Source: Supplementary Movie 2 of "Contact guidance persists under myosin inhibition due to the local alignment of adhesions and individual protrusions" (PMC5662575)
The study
The authors film cultured cells on fibrous substrates, either flat scaffolds of electrospun polycaprolactone (PCL) fibres or 3D collagen, and test what non-muscle myosin II activity does in the cells' response to fibre direction.

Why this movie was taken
It is the drug-treated counterpart of a control movie. HT-1080 human fibrosarcoma cells were seeded on a fibronectin-coated scaffold of aligned PCL fibres (about 700 nm in diameter) with 20 µM Y-27632 (Rho kinase inhibitor) and 10 µM ML-7 (myosin light chain kinase inhibitor), which together inhibit myosin II. Cells are stained with the membrane dye DiI, shown as an intensity heatmap because brightness differs greatly between cells; the colours have no physiological meaning. The fibres are not shown. Single low-magnification (10x) field; the white box marks the area used for a figure. Imaging began within about 20 min of seeding, with z-stacks every 1 min for 30–45 min; no clock is printed. Pixel size is about 0.83 µm, so the field is about 425 µm wide if not rescaled.

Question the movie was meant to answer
How do the shape, protrusions and orientation of cells on aligned fibres behave over time when myosin II is inhibited?

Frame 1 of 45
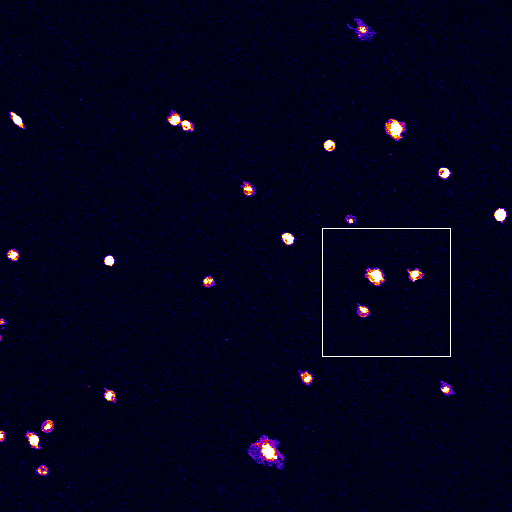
These HT-1080 fibrosarcoma cells have just landed on aligned, fibronectin-coated fibres and are starting to convert from suspended spheres into adherent cells. Normally integrins grip the fibronectin, Rac- and Arp2/3-driven actin polymerisation pushes membrane outward, and myosin II, switched on through Rho kinase and MLCK, pulls on the new adhesions, stiffens the cortex and retracts protrusions that are poorly anchored. Each fibre, about 700 nm wide, offers a long adhesive track with little to hold sideways, so direction could be read by contraction or simply by where adhesion and polymerisation can proceed. With both kinases inhibited, the movie asks which parts of that response survive without contractility.

Most cells are still early in attachment: compact bodies roughly 10 µm across, some smooth and round, others with ragged edges. Several have one or two stubby protrusions, and many of these point along the same diagonal, as does the long axis of one spindle-shaped cell. That shared axis is probably the fibre direction, though the fibres are not shown. Attachment is not synchronous: one large cell already has a thin, broad, irregular skirt of membrane around a thick centre, spread across the diagonal as well as along it. Saturated DiI reflects dye load and cell thickness, not activity.

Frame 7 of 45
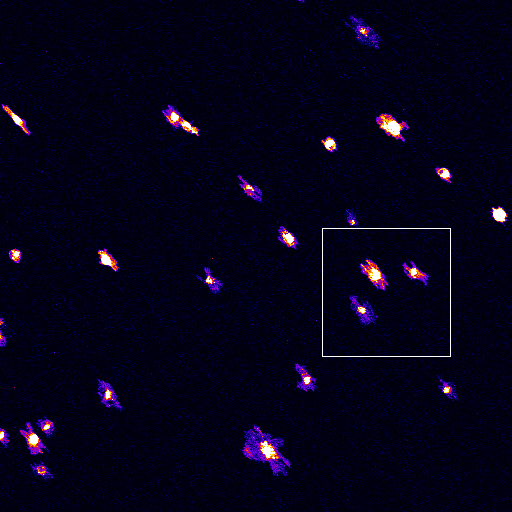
The cells are spreading mostly along one shared axis despite inhibition of both kinases, so early alignment seems to need little myosin II contraction, if the drugs are fully effective. Over about 6 min most compact cells become elongated, generally by pushing out at both ends while the cell body stays in place. The spindle-shaped cell lengthens from about 20 to 35 µm, just over 1 µm/min per end, a plausible rate for actin-driven protrusion. A smooth sphere becomes a roughly 24 µm spindle without first forming a broad skirt.

That so many separate cells share this axis strengthens the case that it is the fibre direction. Probably, integrin adhesion favours membrane advancing along a fibre over membrane crossing a gap. Several edges split into parallel fingers, perhaps each following a fibre. Guidance is incomplete: the large cell extends lobes along the axis but keeps its wide lateral skirt. At least three cells remain compact and nearly round, so attachment is still asynchronous.

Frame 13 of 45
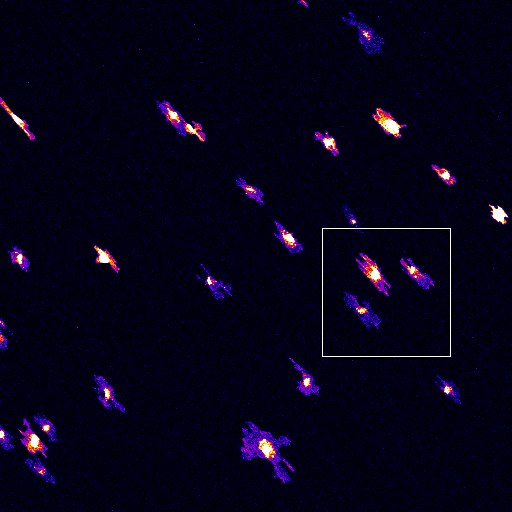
Elongation along the shared axis continues under inhibition of both kinases, and late attachers now join it. Two compact cells, about 13 µm across at frame 7, reach roughly 27 µm, while the left-hand spindle grows from about 35 to at least 46 µm. Cell bodies scarcely travel, so this is still mostly two-ended spreading, probably actin-driven, rather than migration.

The upper boxed cell lengthens to about 45 µm as its ends divide into parallel fingers, strengthening the idea that protrusions track separate fibres. With contractility low, separate fingers may persist because little tension pulls them into one smooth edge; a control is needed to judge that.

Protrusions also reshape. A cell left of the box replaces one broad end with thin strands while its opposite end fans out, so some membrane withdraws, perhaps by residual myosin activity, membrane tension or actin turnover. Alignment remains imperfect: the large cell keeps side lobes, and one of a touching pair forks off-axis.

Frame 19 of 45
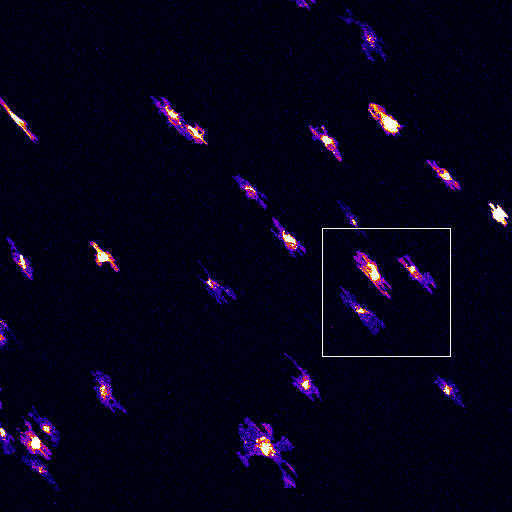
Actin-driven elongation along the fibre axis probably continues without strong contraction, but it is now uneven between cells. The small cell near the left edge lengthens from about 24 to 40 µm and its body creeps about 4 µm toward one end. The lower boxed cell lengthens from about 41 to 50 µm, nearly 1 µm/min per end, with its body in place. The leftmost spindle and the compact bright cell at the far right change little.

Cells also remodel off-axis membrane. The touching pair's fork does not withdraw: membrane bridges its prongs around a small hole, turning the fork into a web while the pair as a whole lengthens along the axis. The cell above the large one does lose width, as its blunt end tapers and its opposite strand thins. Such remodelling probably needs only weak adhesion, actin turnover or membrane tension, though residual myosin could contribute.

The upper boxed cell's fingers at one end merge into a smoother lobe, weakening my suggestion that low tension keeps fingers separate. The large cell keeps its side lobes, now more sharply separated, with its long extension ending in a broad patch beyond a thin neck.

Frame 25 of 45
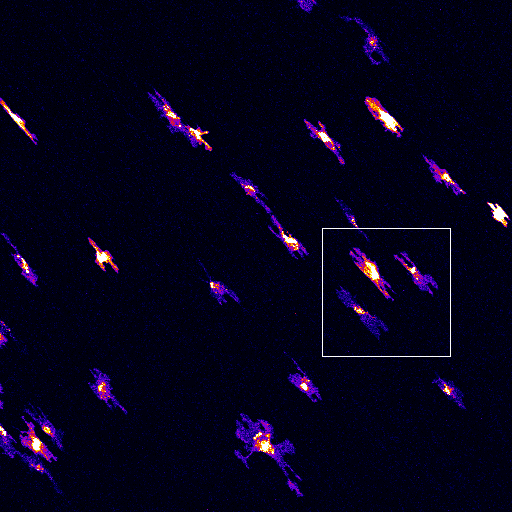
Protrusions probably keep growing by actin polymerisation along the fibre axis, while some cells thin in the middle as their ends advance. The small cell near the left edge reaches about 53 µm from 40, and three cells above and right of the box gain roughly 8 to 11 µm each, still a little under 1 µm/min per end. Several bodies also creep 3 to 4 µm along the axis in these 6 min.

Just left of the box's upper edge, one cell sends a narrow process down the axis until it meets its neighbour's tip. The two may share a fibre or bundle; at this resolution, contact cannot be told from close overlap, and nothing shows a stable junction.

Membrane bridges between prongs come and go. In the touching pair the web over the fork fills, then opens, and the off-axis arm stands free again. The uppermost complete cell does the opposite, its two prongs joining at their tips around a hole. The large cell's long extension advances about 9 µm, but a side lobe thins to a stalk rather than withdrawing completely. Such lingering thin connections fit weak contractile retraction, though a control is needed.

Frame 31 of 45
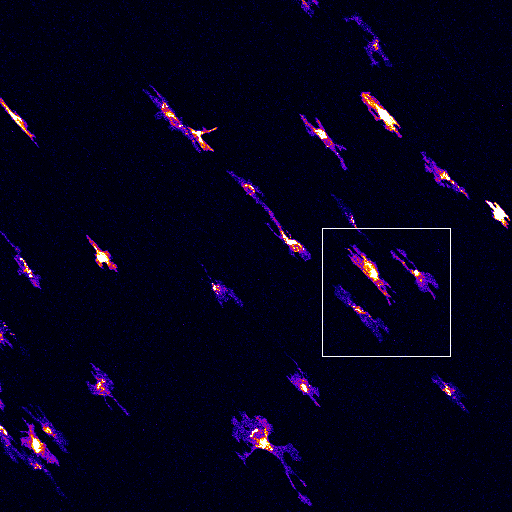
Actin-driven extension along the fibre axis probably continues, but the cells increasingly separate into thick bodies joined by thin processes to spread ends. The large cell shows this best: its long extension advances about 10 µm in 6 min, nearly 2 µm/min, while its neck stays narrow. Its body does not follow that front; it shifts about 4 µm the opposite way, toward the broad skirt. The two sides are therefore probably pulling against each other, and the wider adhesive skirt has the stronger hold on the body.

The right boxed cell's upper end has thinned to strands, and the cell near the lower left withdraws part of its lower edge, leaving slender strands behind. Adhesion probably holds these while neighbouring membrane recedes. Other cells simply lengthen, including one above the box, from about 50 to 61 µm.

The touching pair's off-axis arm grows by roughly 8 µm, so fibre guidance still does not suppress lateral protrusion. The process linking the two cells left of the box persists and looks more continuous, but a junction remains unproven.

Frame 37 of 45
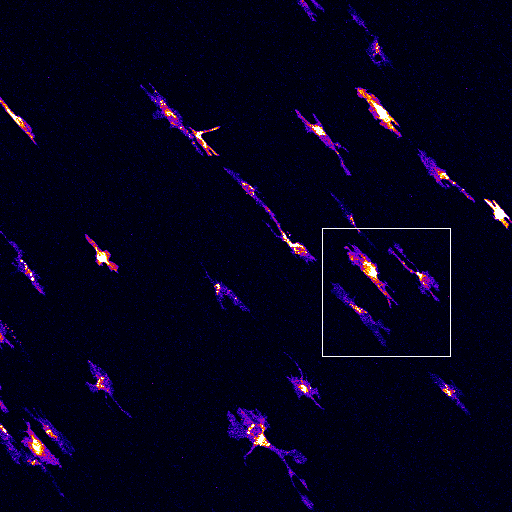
Elongation continues at much the same pace in many cells, while membrane between their anchored ends keeps thinning into strands. The typical cell again gains about 5 to 6 µm in 6 min; one above the box adds about 11 µm and one above and right of it goes from 56 to 64 µm as its lower end narrows into a thin process. The large cell is the exception: its long extension gains only about 3 µm, after about 10 µm before. Its side lobe meanwhile grows and its opposite skirt creeps outward about 6 µm, so its protrusive activity has shifted rather than stopped. A smaller side lobe shrinks to a bare stalk.

The uppermost complete cell brings its hooked, off-axis arm into line: a new tip extends along the axis while the sideways tip withdraws. Left of the box, the cleft between a cell's two lower prongs deepens as the long prong advances about 7 µm. Probably adhesions hold the prongs while poorly supported membrane withdraws through actin turnover or tension, perhaps with residual myosin.

The touching pair's off-axis arm barely grows but persists. Several bodies shift 3 to 5 µm along the axis, so body movement is slow but real.

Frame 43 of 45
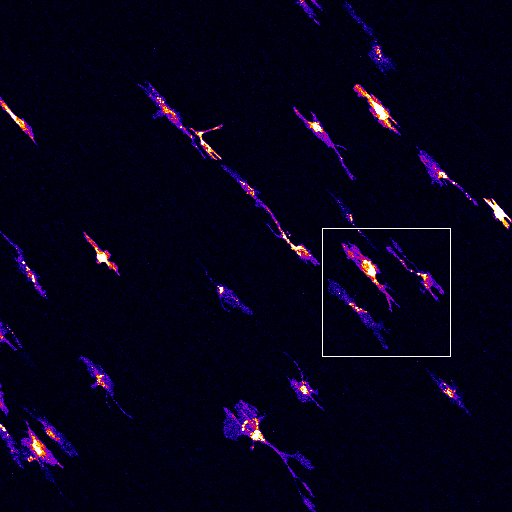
The cells remain stretched along the fibre axis while individual protrusions withdraw, refill or advance, so low contractility has not frozen them. The large cell's bare stalk shortens by about 12 µm in roughly 4–5 min into a beaded stub. Its adhesion probably failed, letting membrane tension, possibly with residual myosin, draw it in, so such strands can withdraw once released.

The same cell's skirt divides into two fan-shaped lobes that spread outward by up to about 7 µm, and its thick body shifts roughly 5 µm that way, nearly keeping pace. The neck to the opposite extension stretches, so opposing anchors probably compete, with the skirt side pulling the body along.

Left of the box, the short prong curls to meet the long one and membrane refills much of the gap between them, showing that recession was reversible. The cell near the lower left extends its upper end about 7 µm, and its body moves about 4 µm the same way, while its rear strand stays anchored. A cell above the box lengthens by about 7 µm. The touching pair's off-axis arm persists, while its two bodies keep drawing apart along the axis, now about 35 µm from an initial 10 µm. Alignment is strong but incomplete; myosin's specific contribution still needs the control.

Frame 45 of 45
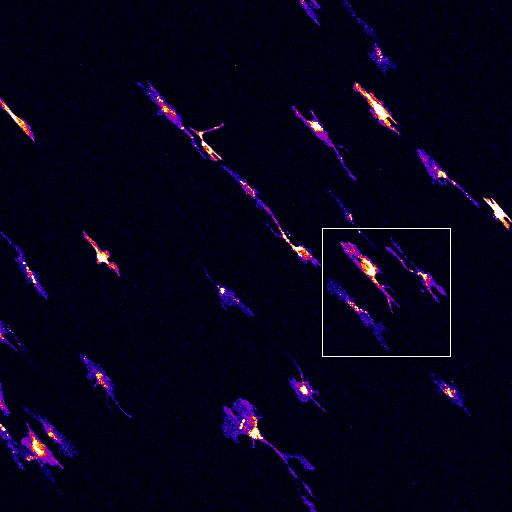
Over these last two minutes the cells largely hold their elongated shapes, with small adjustments at their edges. Typical lengthening is now about 2 µm in 2 min, roughly half the early rate, while adhesions probably keep the ends anchored. The large cell's two fan-shaped lobes remain spread and creep outward by only a few micrometres at most. Its long neck and opposite branches persist, yet its thick body slips another 2 µm or so toward the lobes, so in the probable tug-of-war between anchors the lobed side is gaining. Left of the box, membrane has now refilled most of the remaining notch between the former prongs, probably by renewed actin-driven protrusion between existing anchors. The touching pair's off-axis arm also survives.

Across the movie, strong alignment develops without obvious need for high myosin II activity, assuming effective inhibition, probably because fibres channel adhesion and protrusion. Stretched necks and lingering strands suggest that rear and side attachments are released slowly. Bodies are not stuck, however: about half have moved 10 µm or more along the axis, several toward their faster-advancing end. Only the control can show which of these features depend on myosin II.

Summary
HT-1080 cells probably grip fibronectin-coated fibres through integrins and extend by actin polymerisation, so fibres can channel spreading with little contraction. At 0 min most cells were compact, roughly 10–15 µm across. By 6 min nearly all measurable cells lay within 20° of one axis, by 12 min most had elongated at both ends, and late attachers followed. End advance was often near 1 µm/min early and about half that later, without stopping. By 24 min many cells had narrow middles and thin strands. From 24 to 36 min ends kept advancing while membrane between anchors receded. Edges stayed active to the end: at about 37–41 min one stalk withdrew, and a notch between prongs refilled. By 44 min the lower boxed cell was about 77 µm long.

Bodies moved as well as stretched. About half shifted 10 µm or more along the axis, up to roughly 20–25 µm, in both directions, so this is not drift. Several moved toward their faster-advancing end, and the large cell's body moved toward its broad skirt, away from its long thin extension.

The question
With myosin II inhibited, cells become long, thin and strongly aligned. They extend mainly at both ends, repeatedly split and refill their edges, and keep narrow necks and strands (frames 13, 25, 37 and 45). Alignment is clear by frame 7 and persists. It is imperfect: the touching pair keeps an off-axis arm, and the large cell keeps broad lobes.

In the untreated companion movie most cells also elongate along one axis within minutes, so alignment appears both with and without the inhibitors. The treated cells end longer (median about 46–50 against 33–34 µm for separate cells), with more indented, multi-stranded outlines, and their bodies move further (median 10 against 3 µm). Narrow tails also appear in some untreated cells, so a thin neck alone is not a sign of inhibition. This fits slow release of attachments under the drugs, but not a general failure of bodies to follow their ends. Each condition is one field, and the untreated one is more crowded, so these differences are suggestive. Fibres are unseen and inhibition is not measured. Elsewhere, breast carcinoma cells in blebbistatin still follow parallel collagen lines, and low-traction cells form thin, branched protrusions that depend on Arp2/3 (PMC6244288).

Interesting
First, the touching pair's fork is bridged by membrane (frames 16–22), reopens, and its off-axis arm then lengthens to about 20 µm (frames 25–45). Meanwhile the two bodies draw apart from 10 to about 36 µm. The arm could follow a stray fibre or reflect steering by the neighbour. The arm is certain, its cause unknown. Imaging the fibres and comparing isolated with touching cells would test this.

Second, the uppermost complete cell joins two prongs around a hole by frames 23–25; the hole shrinks and fills by about frame 41. Its opposite, hooked arm swings onto the axis between frames 31 and 41. Membrane may bridge neighbouring fibres around a gap and then fill it. High-resolution imaging of membrane, actin and fibres would show this.

Third, left of the box, the lower cell's body shifts roughly 11 µm away while the process linking it to its neighbour persists (frames 25–45). This could be adhesion between cells, or a tail anchored to a shared fibre. The link is clear, its nature uncertain. Cadherin and paxillin imaging, or laser cutting of the link, would help.

